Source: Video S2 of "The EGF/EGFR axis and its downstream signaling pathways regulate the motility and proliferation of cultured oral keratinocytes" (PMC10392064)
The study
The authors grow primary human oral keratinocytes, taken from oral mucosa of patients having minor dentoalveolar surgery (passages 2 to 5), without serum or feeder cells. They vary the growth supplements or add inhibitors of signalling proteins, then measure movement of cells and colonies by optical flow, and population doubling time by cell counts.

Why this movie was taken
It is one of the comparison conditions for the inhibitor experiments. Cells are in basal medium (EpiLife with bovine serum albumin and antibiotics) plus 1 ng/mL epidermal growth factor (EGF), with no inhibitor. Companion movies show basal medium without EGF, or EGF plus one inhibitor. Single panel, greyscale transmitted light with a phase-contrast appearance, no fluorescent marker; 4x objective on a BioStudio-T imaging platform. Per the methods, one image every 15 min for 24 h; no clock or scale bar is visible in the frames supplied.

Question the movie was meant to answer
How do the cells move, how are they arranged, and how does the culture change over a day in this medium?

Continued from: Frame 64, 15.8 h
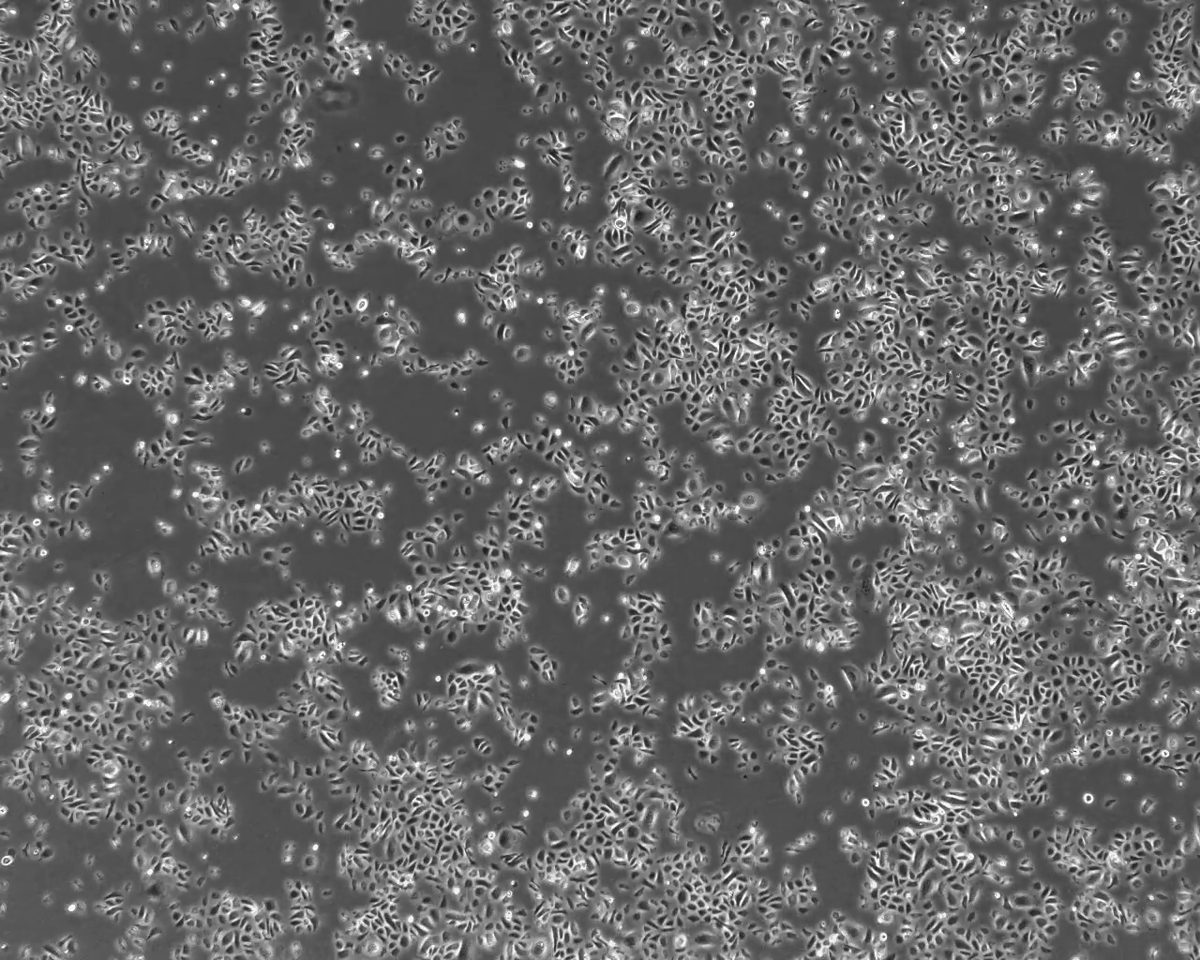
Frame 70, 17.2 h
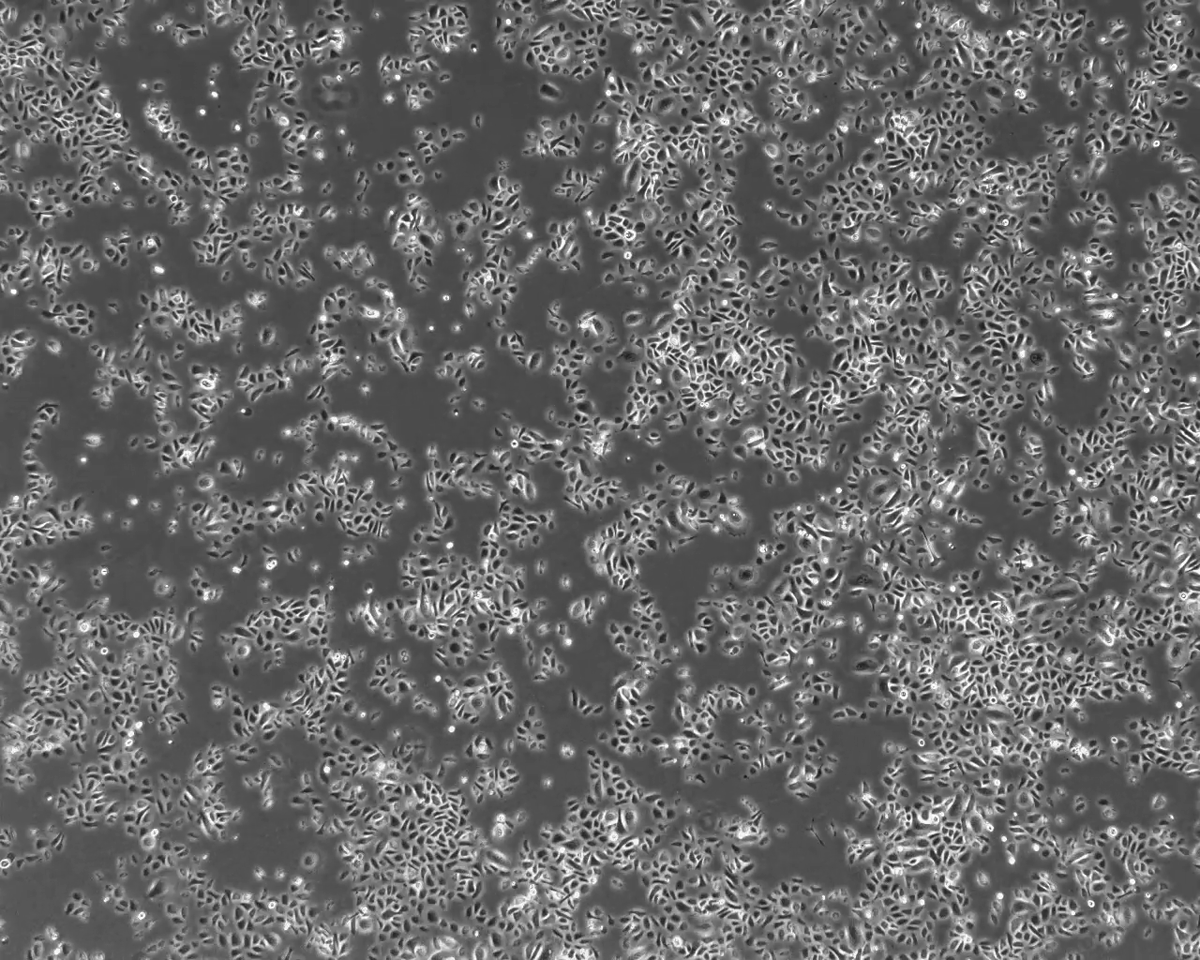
The keratinocytes reverse the last separation. The dense island spreads back over the diagonal lane, linking with the group below along the lane's upper part by about 17.0 h, while the lower part stays open. The pocket inside the island holds until roughly 16.5 h, then shrinks quickly as cells enter it. On the island's far flank, cells draw apart, leaving a broad bare space by 16.8 to 17.2 h. EGF-supported crawling probably fills free space while actomyosin pull through cadherin contacts opens it elsewhere.

A few very long, thin cells stretch across the open space between groups from about 16.5 h, as expected if they are pulled at both ends or slow to release their rear adhesions.

A stack of parallel cells near the new opening shifts only slightly for over an hour, then loosens by 17.2 h, again showing that alignment need not mean rapid sideways travel. The large, flat keratinocyte beside the lane also barely moves, consistent with a slow subset. The two-lobed cell in the pocket turns irregular by 16.0 h and is then lost among arriving cells, so that division stays unconfirmed. Cover still rises, to about 62% of the field.

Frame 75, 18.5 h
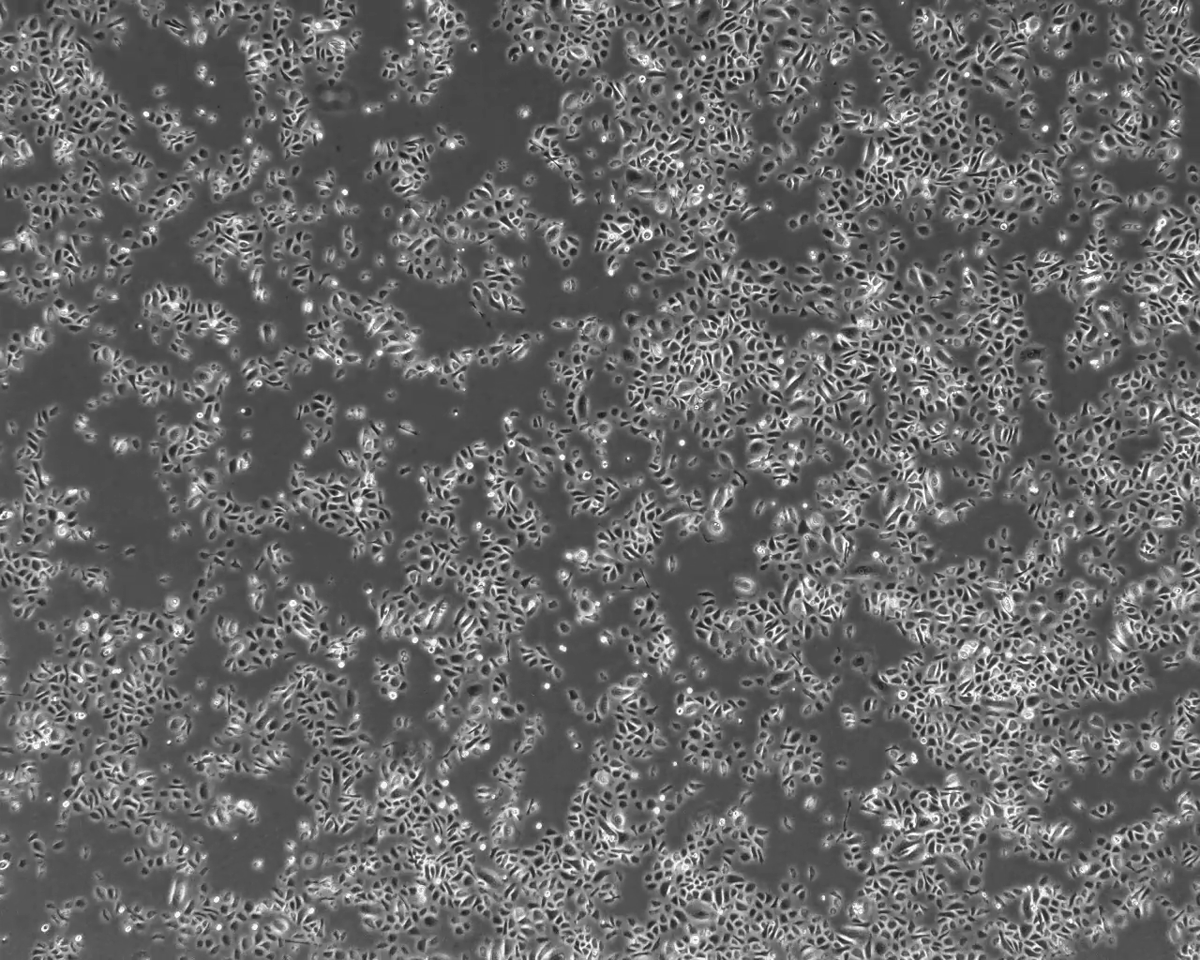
The keratinocytes pull apart along one flank of a dense island while staying crowded inside it. Scattered cells there begin to clear by about 17.8 h, and by 18.2 h they leave a bare pocket that persists at 18.5 h. One large, flat keratinocyte with a dark centre remains almost fixed as its smaller neighbours leave, good evidence for a slow subset, though strong adhesion, differentiation or senescence could each explain it. A few very thin, drawn-out cells appear at the pocket's edge, probably stretched between adhesions as the groups part.

On the island's opposite flank, elongated cells line up into a side-by-side stack by 18.2 h. Above it, an irregular opening is reshaped into a more compact gap. Elsewhere, cells link into a thin chain across open substrate by about 18.2 h.

EGF-supported crawling and actomyosin pull through cadherin contacts probably still compete. A compact rounded cell at 18.2 h becomes lobed by 18.5 h, probably late in division. Gaps move more than they close in any one hour, yet cells now cover about 64% of the field, so growth is filling the substrate gradually.

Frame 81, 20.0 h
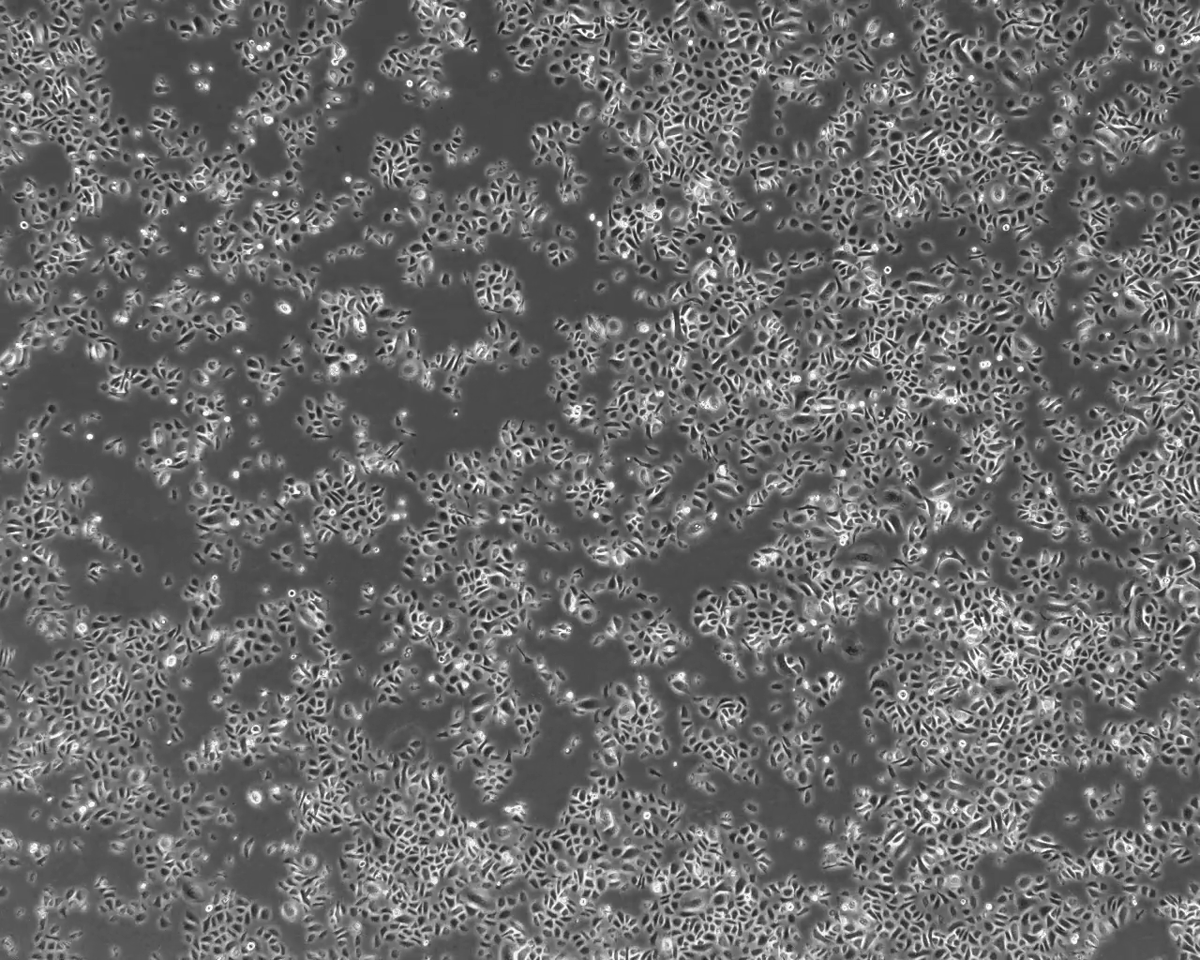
The keratinocytes close one opening within the dense region while keeping or making others. Cells from several sides enter a broad pocket between two crowded groups by 19.0 h, and by 19.5 h elongated cells span most of it, leaving only small gaps. This is too fast for division to explain, so crawling into free space, probably EGF-supported, must do most of the filling. Meanwhile, a group on the island's far flank gathers into a compact, rounded cluster by 19.5 h and the channel beside it extends, while a bare space opens farther along that flank. Actomyosin pull through cadherin contacts could produce this gathering.

The large, dark-centred keratinocyte in the neighbouring pocket stays in place but changes shape, from rounded and spread at 18.8 h to drawn out by 19.0 to 19.2 h, then compact again. It therefore travels little without being inert, so firm adhesion fits. A second large, flat cell between the crowded groups also barely shifts.

The cell that was lobed at 18.5 h is a pair of slender daughters by 18.8 h. Inside the dense region, several spread cells round up by 19.8 h and pinch into doublets at 20.0 h. Division is therefore visible while cover reaches about 66%.

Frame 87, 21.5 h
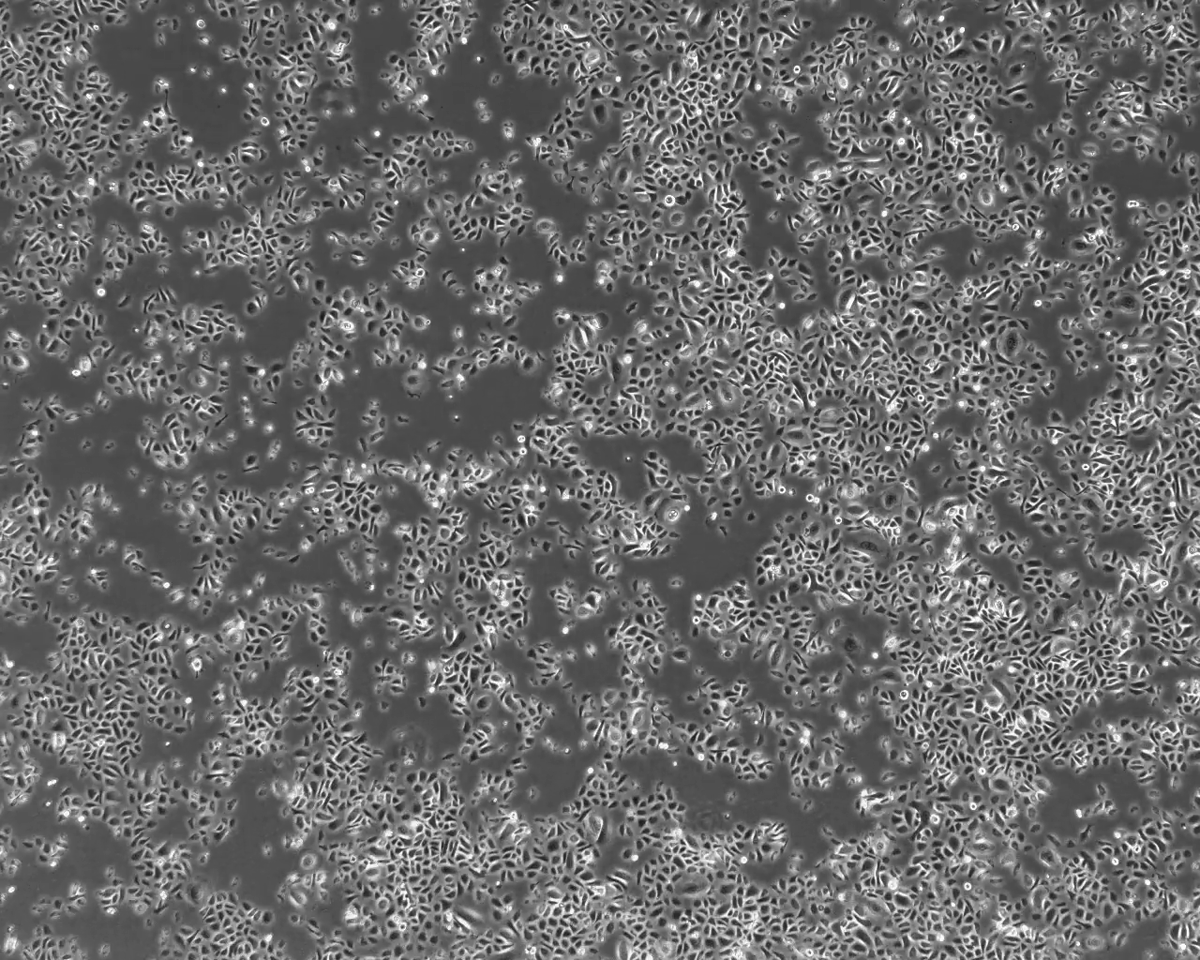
The keratinocytes reopen part of the space they recently filled, showing again that a closed gap is not sealed. Cells just below the dense island separate by 20.8 h, leaving a bare pocket with a sharp upper edge that persists to 21.5 h. Above, a transverse channel becomes a rounder pocket by 20.8 h, then narrows as cells cross it. Farther away, the rounded cluster loosens, and a band of bare substrate opens below the central groups. Actomyosin tension probably compacts the pocket's edge, while EGF-supported crawling probably closes the channel.

The large, dark-centred keratinocyte stays put as smaller cells partly fill its pocket. Another large keratinocyte, with bright granules and a rounded outline, shifts only a cell width or two, so the slow subset does move a little.

Division is now followed to completion: a doublet in the dense region at 20.0 h becomes two spread daughters side by side by 20.2 h, so daughters flatten within about 15 minutes. At the culture's open edge, another spread cell rounds up at 20.8 h, stays round for about half an hour and splits at 21.5 h. Such divisions help raise cover to about 69% of the field.

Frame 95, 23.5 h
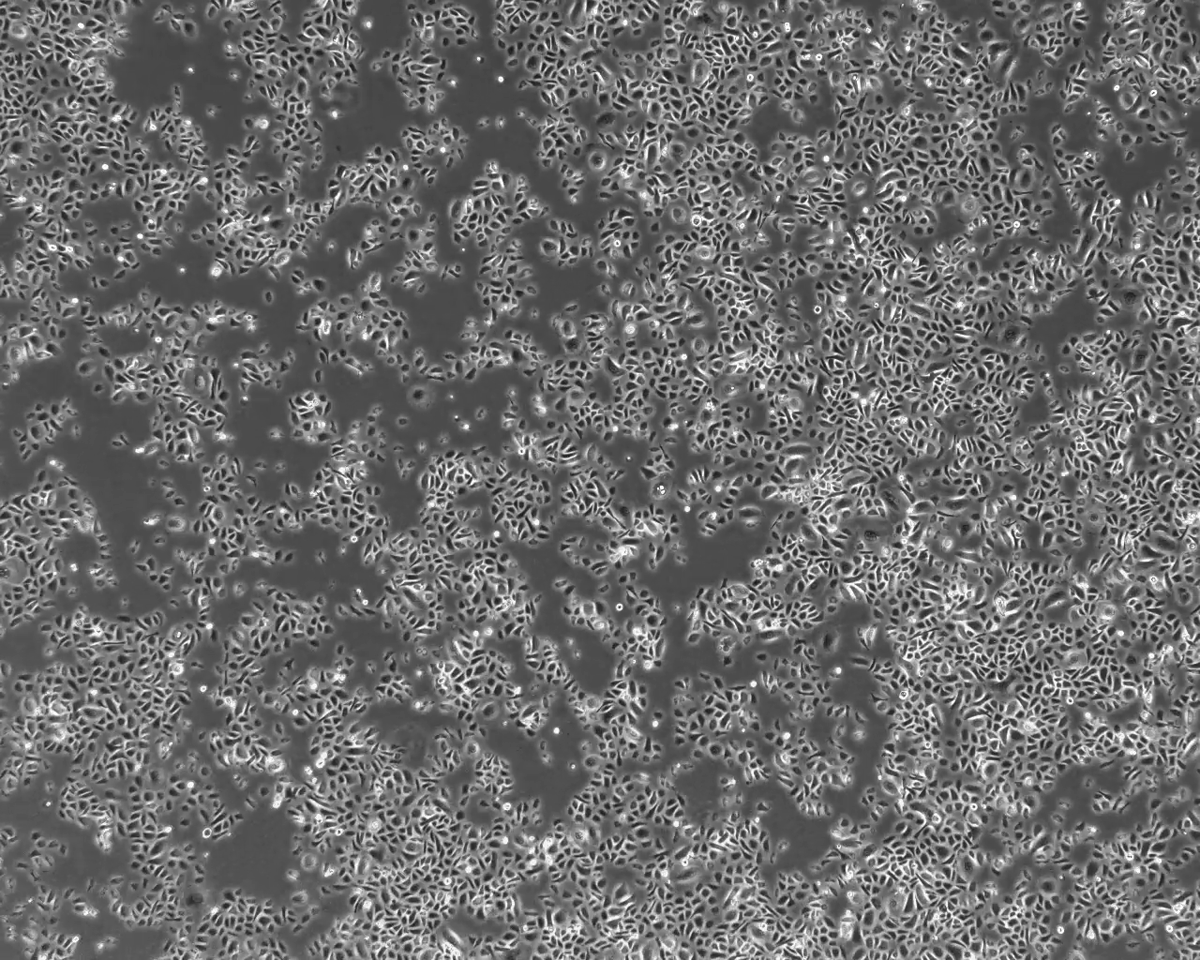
The keratinocytes near the end of the day still migrating, with the densest region now more continuous while other areas open. A diagonal lane there first widens at 21.8 h, then shrinks to a pocket by 22.5 to 22.8 h and is largely crossed by 23.2 to 23.5 h. An opening nearby is only reshaped and narrowed. The sharp-edged pocket below the central island also fills, so that edge was temporary. Meanwhile, islands in the sparser region draw apart, lengthening a bare lane. Closure within an hour or so points to crawling, probably EGF-supported, more than division; actomyosin pull through cadherin contacts could open the lane.

The large, dark-centred keratinocyte travels little but elongates by 22.2 to 22.8 h, then becomes more compact again, repeating its earlier shape change. This favours a living, firmly attached cell over residue or late degeneration.

At the open edge, the pair that had just split consists of two round halves at 21.8 h and two flattened daughters by 22.0 h. Fuller packing therefore includes new cells: cover reaches about 73%, and spread cells have increased by roughly a twelfth since 21.5 h. EGF's contribution needs the companion movie without it.

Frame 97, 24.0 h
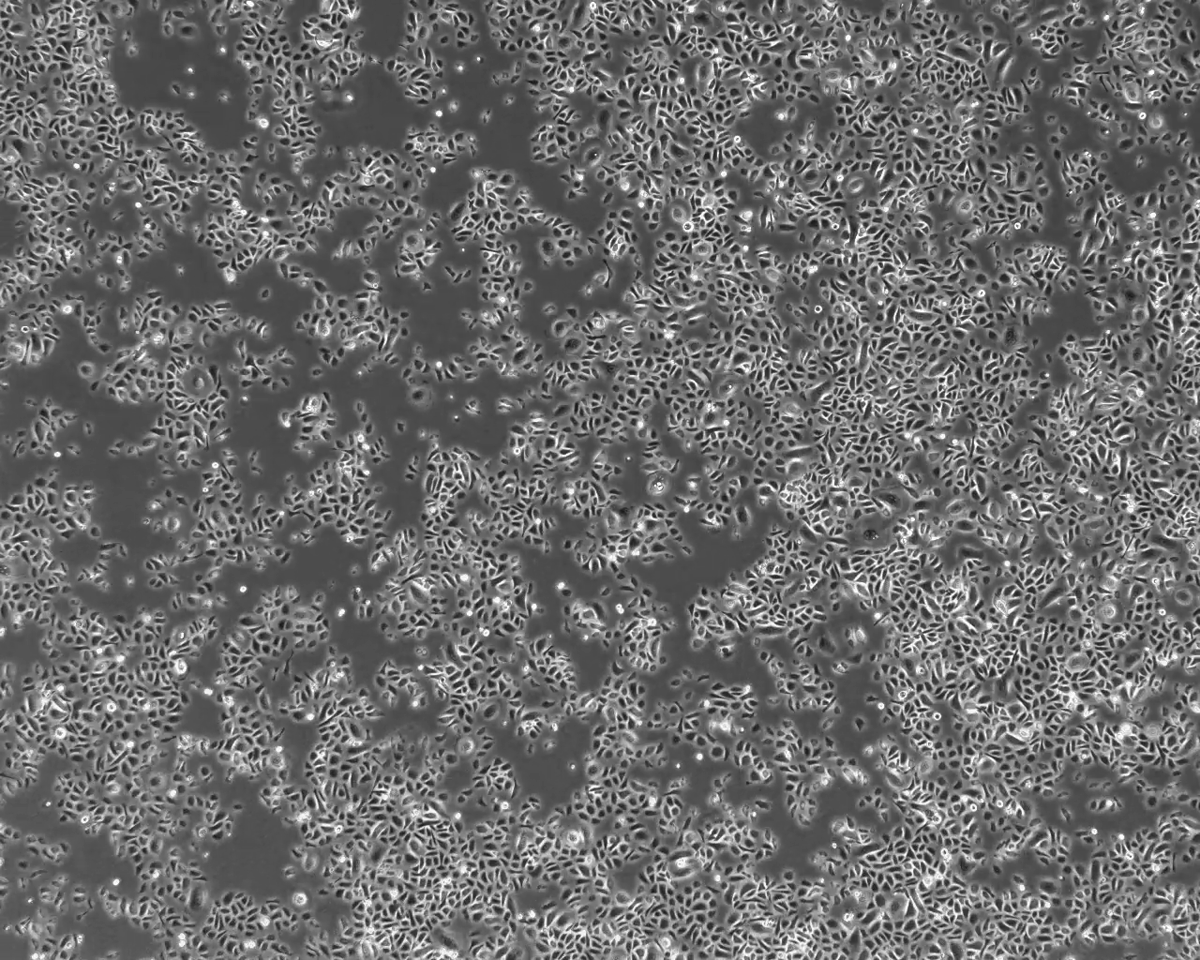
The keratinocytes are still exchanging space at the last time point, with no sign of settling into a sealed sheet. Cells from the dense island and the looser group beside it enter the lower part of the bare lane between them by 23.8 h, and by 24.0 h they bridge it; the upper part stays open. Along the island's lower flank, strands draw back by 23.8 h and leave a small cluster isolated in a wider clearing, and this cluster loosens into a few cells by 24.0 h. Crossing within half an hour fits crawling, probably EGF-supported, while retraction and actomyosin pull through cadherin contacts could clear the flank.

A large, flat keratinocyte in the lane's upper part barely moves, again fitting a slow subset.

Over the day, this medium sustained motility, repeated reversible gathering and growth, but not confluence. Cells cover about 74% of the whole field against 37% at the start, and nearly 90% of its densest part. The share of growth and movement that depends on EGF still needs the EGF-free companion.

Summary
Oral keratinocytes crawl, gather, separate and multiply in EGF medium. At 0 h they form small islands and chains covering about 37% of the field. By 2.5 h islands merge and split, and by 5.5 h neighbours travel together. Through 24 h, openings close and reappear, often within an hour or two, so contacts hold cells together but yield easily. Lamellipodial crawling, cadherin adhesion and actomyosin pull probably produce this, with EGF receptor signalling supporting motility; none was measured.

Beneath this fast redistribution, the culture grows steadily. Cover rises to about 53% at 12.2 h and 74% at 24.0 h, and spread cells increase roughly two and a half to three times, in crowded and sparse areas alike. Division is visible: spread cells round up, often for half an hour or more, split into doublets and flatten as two daughters within about 15 to 30 minutes (20.0 to 20.2 h; 21.5 to 22.0 h). Fast gap closure is migration; the day-long rise is most likely mainly division. Inflow or late spreading could add a little. By 24 h much of the denser side is a nearly continuous layer of compact, polygonal cells, with bare channels elsewhere.

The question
The movie answers this clearly. Keratinocytes migrate singly and in loose, short-lived groups, repeatedly exchanging neighbours. Their arrangement changes from scattered islands at 0 h, to broader linked groups at 8.0–12.2 h, to a network at 18.5 h and a largely continuous but incomplete layer at 24.0 h. The rise in image counts corresponds to a doubling time of roughly 15 to 17 h; direct cell counts would be more reliable.

The companions suggest what EGF adds. Without EGF, islands stay more compact and change more slowly: isolated cells move about half as far in 15 minutes, and spread cells only about double in the day. With EGF plus the receptor inhibitor PD168393, movement is similarly slow and the increase is about 1.8-fold. EGF receptor signalling therefore appears to matter most visibly for motility and dispersal, while growth continues more slowly without added EGF. This compares one movie per condition with different starting densities.

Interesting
1. Large, flat keratinocytes travel little while smaller cells rearrange around them. One with a dark, granular centre can be recognised from about 3 to 24 h and stays within a few cell widths, so it is a living, thinly spread cell and not residue. In epidermal cultures, large, flattened cells make up terminal colonies that stop growing (PMC3628097); strong adhesion is an alternative. I am confident of the slow behaviour, but not its cause. Tracking followed by involucrin, p16 and paxillin staining would help.

2. Elongated cells form side-by-side stacks that dissolve, some within an hour. Isolated elongated cells moved nearly at right angles to their long axis in about 45% of steps, against about a third by chance, a weak tendency in a small sample. Some stacks barely move, so packing or mutual pulling remains possible. High-magnification actin imaging with traction-force measurement could separate these.

3. Neighbours still rearrange at high density, and openings form even as cells accumulate. Weak junctions at low calcium could allow this, but cells in the same basal medium without EGF keep more compact islands, so EGF signalling probably loosens contacts or drives motility further. EGF receptor activation disrupts cadherin junctions in a keratinocyte carcinoma line (PMC3270554). I am moderately sure of the behaviour and unsure of the mechanism. Raising calcium or blocking E-cadherin, with and without EGF at matched density, would test this.

